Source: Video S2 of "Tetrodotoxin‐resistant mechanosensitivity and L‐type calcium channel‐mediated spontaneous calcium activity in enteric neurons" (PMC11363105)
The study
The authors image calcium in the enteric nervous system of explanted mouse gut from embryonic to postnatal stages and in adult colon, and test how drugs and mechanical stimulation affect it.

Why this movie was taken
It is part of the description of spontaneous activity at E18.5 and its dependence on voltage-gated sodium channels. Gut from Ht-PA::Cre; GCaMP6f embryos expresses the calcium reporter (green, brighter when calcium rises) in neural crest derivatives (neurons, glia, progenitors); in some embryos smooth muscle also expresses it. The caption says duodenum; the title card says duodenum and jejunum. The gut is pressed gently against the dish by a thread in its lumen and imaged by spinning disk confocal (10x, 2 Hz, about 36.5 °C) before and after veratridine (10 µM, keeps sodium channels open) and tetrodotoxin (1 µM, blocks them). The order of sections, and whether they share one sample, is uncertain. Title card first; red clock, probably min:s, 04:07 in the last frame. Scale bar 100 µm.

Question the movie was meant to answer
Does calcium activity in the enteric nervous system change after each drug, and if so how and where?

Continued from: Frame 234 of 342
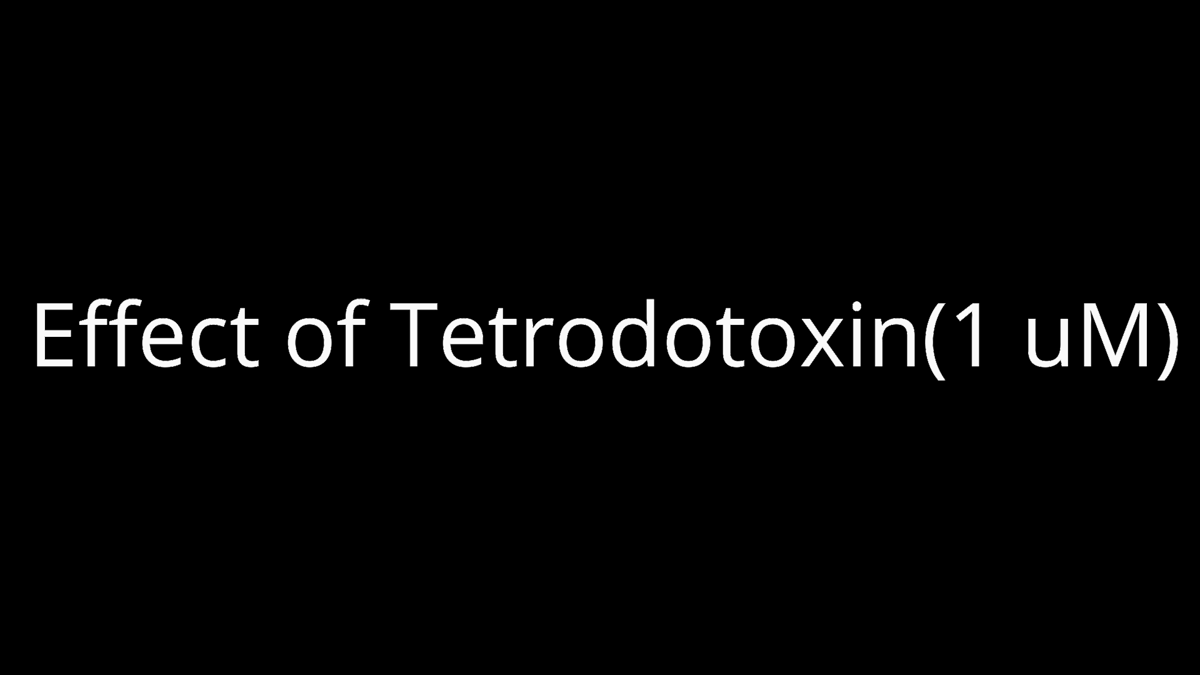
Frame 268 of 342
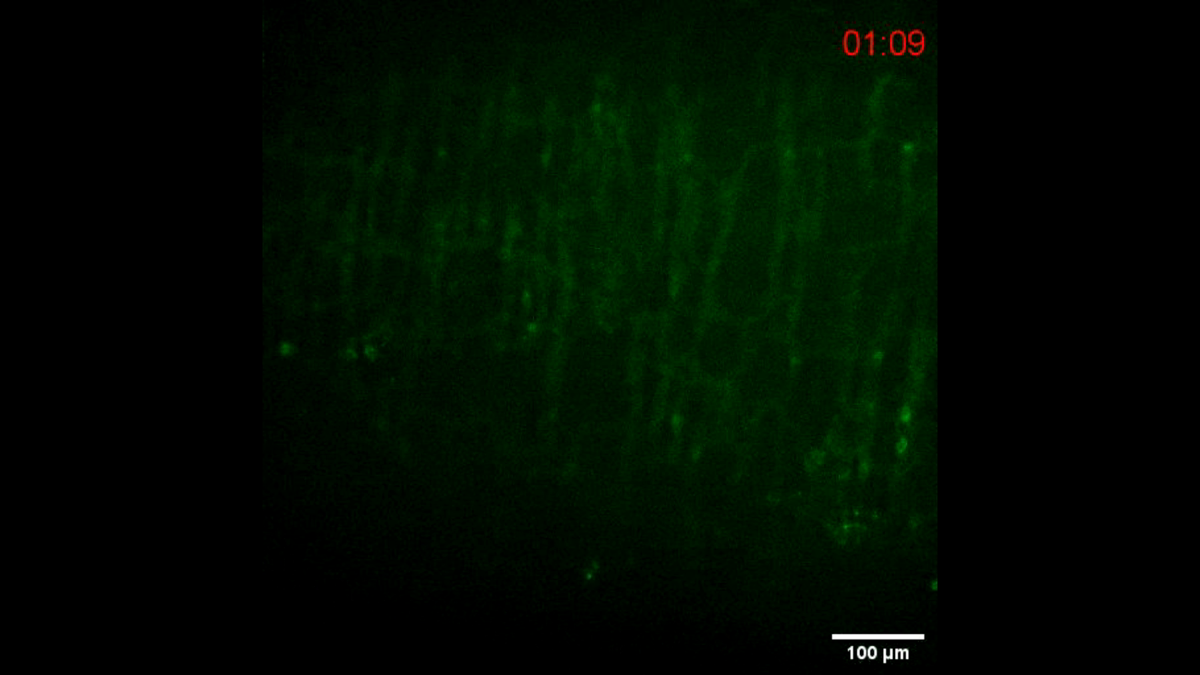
The enteric network in this tetrodotoxin section still contains bright cells, but one moment cannot show whether they are firing. GCaMP6f is low along the strands and the open meshes between them, with brighter cells scattered along the strands, including a pair on one strand near the side of the field, and a small cluster near the edge of the gut wall. Their brightness could reflect glial or sodium-independent calcium, neurons not yet blocked, or simply more reporter.

The strands run around the gut, many of them thick enough to be rows of cell bodies, and lengthwise bundles link them, so these are probably the circumferential neuronal stripes of the fetal mouse plexus (PMC10170115). No strand is uniformly bright, so there is no sign here of a muscle wave or network-wide load.

The clock reads 01:09, earlier than the end of the veratridine section, and no landmark cell can be matched to that section. This is therefore a separate recording, probably of another gut or region. It joins in more than a minute after its own clock zero, and nothing marks when the toxin arrived, so the first moments may still be before the drug.

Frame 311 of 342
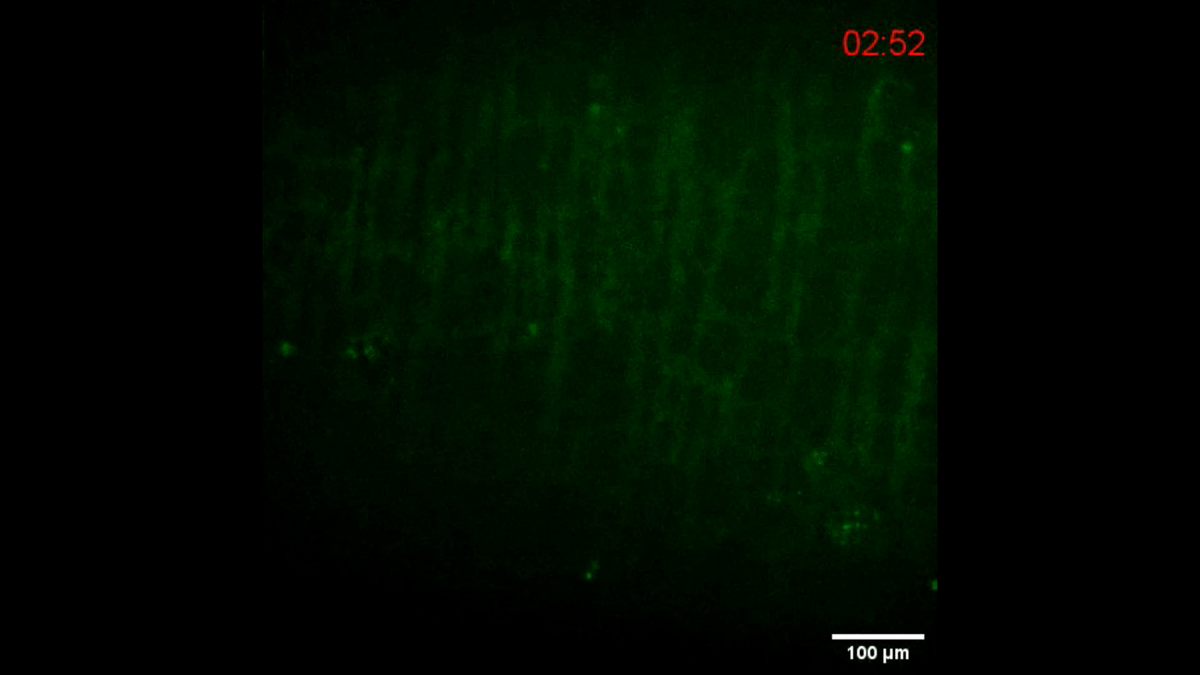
The network goes from lively flashing to near silence within about half a minute under the tetrodotoxin heading. From 01:14 to 01:28 about 27 bright flashes appear in cells along the strands, most lasting 2 to 5 s: the paired cells bright at 01:09 are dim within seconds, and another strand cell flares at 01:24 and is dim by 01:31. Only about six more bright flashes follow by 01:48, and none from then to 02:52, when just a few faint, brief brightenings remain.

The strands do not move by as much as a micrometre and stay equally sharp, so neither focus loss nor movement explains the stop. The early pace resembles that under veratridine, so this tissue was active just before. The collapse fits neurons losing sodium spikes as the toxin takes hold, with the early flashes from cells not yet blocked. The time of toxin arrival is not marked, so a spontaneous end to a burst of activity cannot be excluded. The earliest flashes may also be untreated activity, or depend on veratridine still present.

A few spots, including the cluster near the gut's edge, stay steadily bright, which suggests strong expression, damaged calcium-loaded cells or autofluorescence rather than tetrodotoxin-resistant firing. No muscle wave is visible, but the wall was already still while cells flashed.

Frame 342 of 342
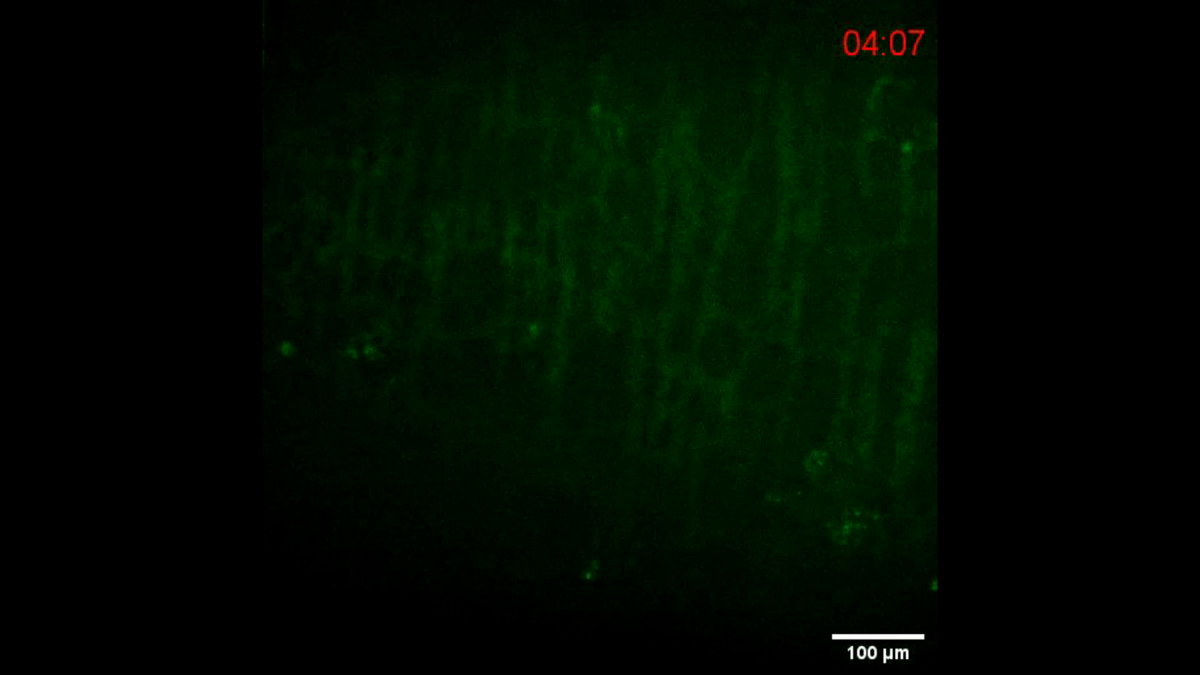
The reporter-expressing cells stay quiet to the end of the tetrodotoxin section. No bright flash appears between 02:52 and 04:07, extending the silence since about 01:48 to more than two minutes; only a few faint brightenings lasting a few seconds are seen, near 02:55, 03:24 and 03:57. Flashes came several times every few seconds early in this same field, and kept coming for over two minutes under veratridine. A chance lull is therefore unlikely, and the quiet fits cells that depend on sodium spikes, directly or through transmitter from spiking neurons. The faint remnants could be weak sodium-independent calcium entry, glia, or incomplete block. Run-down cannot be excluded.

The strands and meshes remain sharp and in place, so the cells have not left focus. The same few spots stay bright, including those at the gut's edge, with no sign of strong tetrodotoxin-resistant firing.

The wall is motionless and no muscle wave appears. Because it was equally still while cells flashed at the start of this section, its stillness cannot be credited to the toxin and does not bear on whether the movement seen in the first section was myogenic.

Overall, the movie shows frequent single-cell flashes under veratridine and their loss under tetrodotoxin, without a network-wide rise in either.

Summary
Neurons, glia and progenitors derived from neural crest form a grid in the wall of the E18.5 small intestine. Strands run around the gut and lengthwise bundles link them; the thicker strands are probably ganglia, which in the fetal mouse are stretched around the circumference (PMC8206791). GCaMP6f brightens when calcium rises. Neuronal spikes can raise it through sodium and then calcium channels; glia usually release it from stores.

In the first section, probably untreated, the network was quiet but not silent, with about 14 brief flashes in 80 s. One strand cell brightened from about 00:16 and stayed bright, and between about 01:23 and 01:36 strands slid some 85 µm past cells that held their place.

After the veratridine card the clock ran on and the same gut reappeared, shifted about 330 µm along its axis. Single cells then flashed out of step, about 70 bright flashes per minute until 03:28 and somewhat fewer by 04:09, most lasting 2 to 5 s. A small group where a bundle crosses the strands lit together twice.

The tetrodotoxin section is a separate recording that starts at 01:09. About 27 bright flashes appeared between 01:14 and 01:28, six more by 01:48 and none after, apart from a few faint ones.

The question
Yes, with limits. Under veratridine, calcium activity becomes more frequent as brief flashes of scattered cells, many on the strands, without lasting network-wide load (frames 164–224). In the stretch of gut seen both before and after the card, flashes rise from about 6 to about 45 per minute. Under tetrodotoxin, lively flashing stops across the field within about half a minute and bright flashes do not return by 04:07, leaving steadily bright spots and a few faint flickers (frames 268–342). Both changes fit activity that depends on sodium channels, directly or through spiking neurons.

Drug arrival is unmarked in both sections. The gut shifted as the veratridine section began, so mechanical disturbance or changed focus could add to the rise. The tetrodotoxin field matches neither earlier field, and its early flashes may be untreated or may depend on veratridine still present. One image about every 2.4 s misses faster events, and no marker separates neurons from glia or muscle.

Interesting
1. Veratridine produced short, unsynchronised flashes rather than the lasting load expected if sodium channels simply stayed open. Neurons may repolarise between bursts and clear calcium, or many may be driven by a few. I am fairly sure of the pattern, unsure of identity. Staining the imaged gut for HuC/D, S100β and smooth muscle actin, with faster imaging, would test this.

2. At a bundle crossing, a cell and parts of a neighbouring strand brightened in the same 2.4 s step at 02:33, faded by about 02:55 and lit again from 03:09 with more neighbours. They could share synaptic input, or glia could be answering transmitter released there. I am fairly confident of the joint timing, not its cause. Purinergic or nicotinic blockers during full-rate imaging would separate these.

3. Strands slid about 85 µm without a visible calcium wave in the first section, whereas in the tetrodotoxin section the wall was still from the start, even while cells flashed. So flashing need not move the wall, and its stillness is not a sign of block. Muscle without reporter could contract unseen, and nerves might contribute, since in mouse small intestine at this age tetrodotoxin abolishes clusters of contractions that depend on nerves (PMC10418201). Imaging a muscle-targeted calcium reporter, then adding tetrodotoxin or nifedipine to the same gut, would test this.

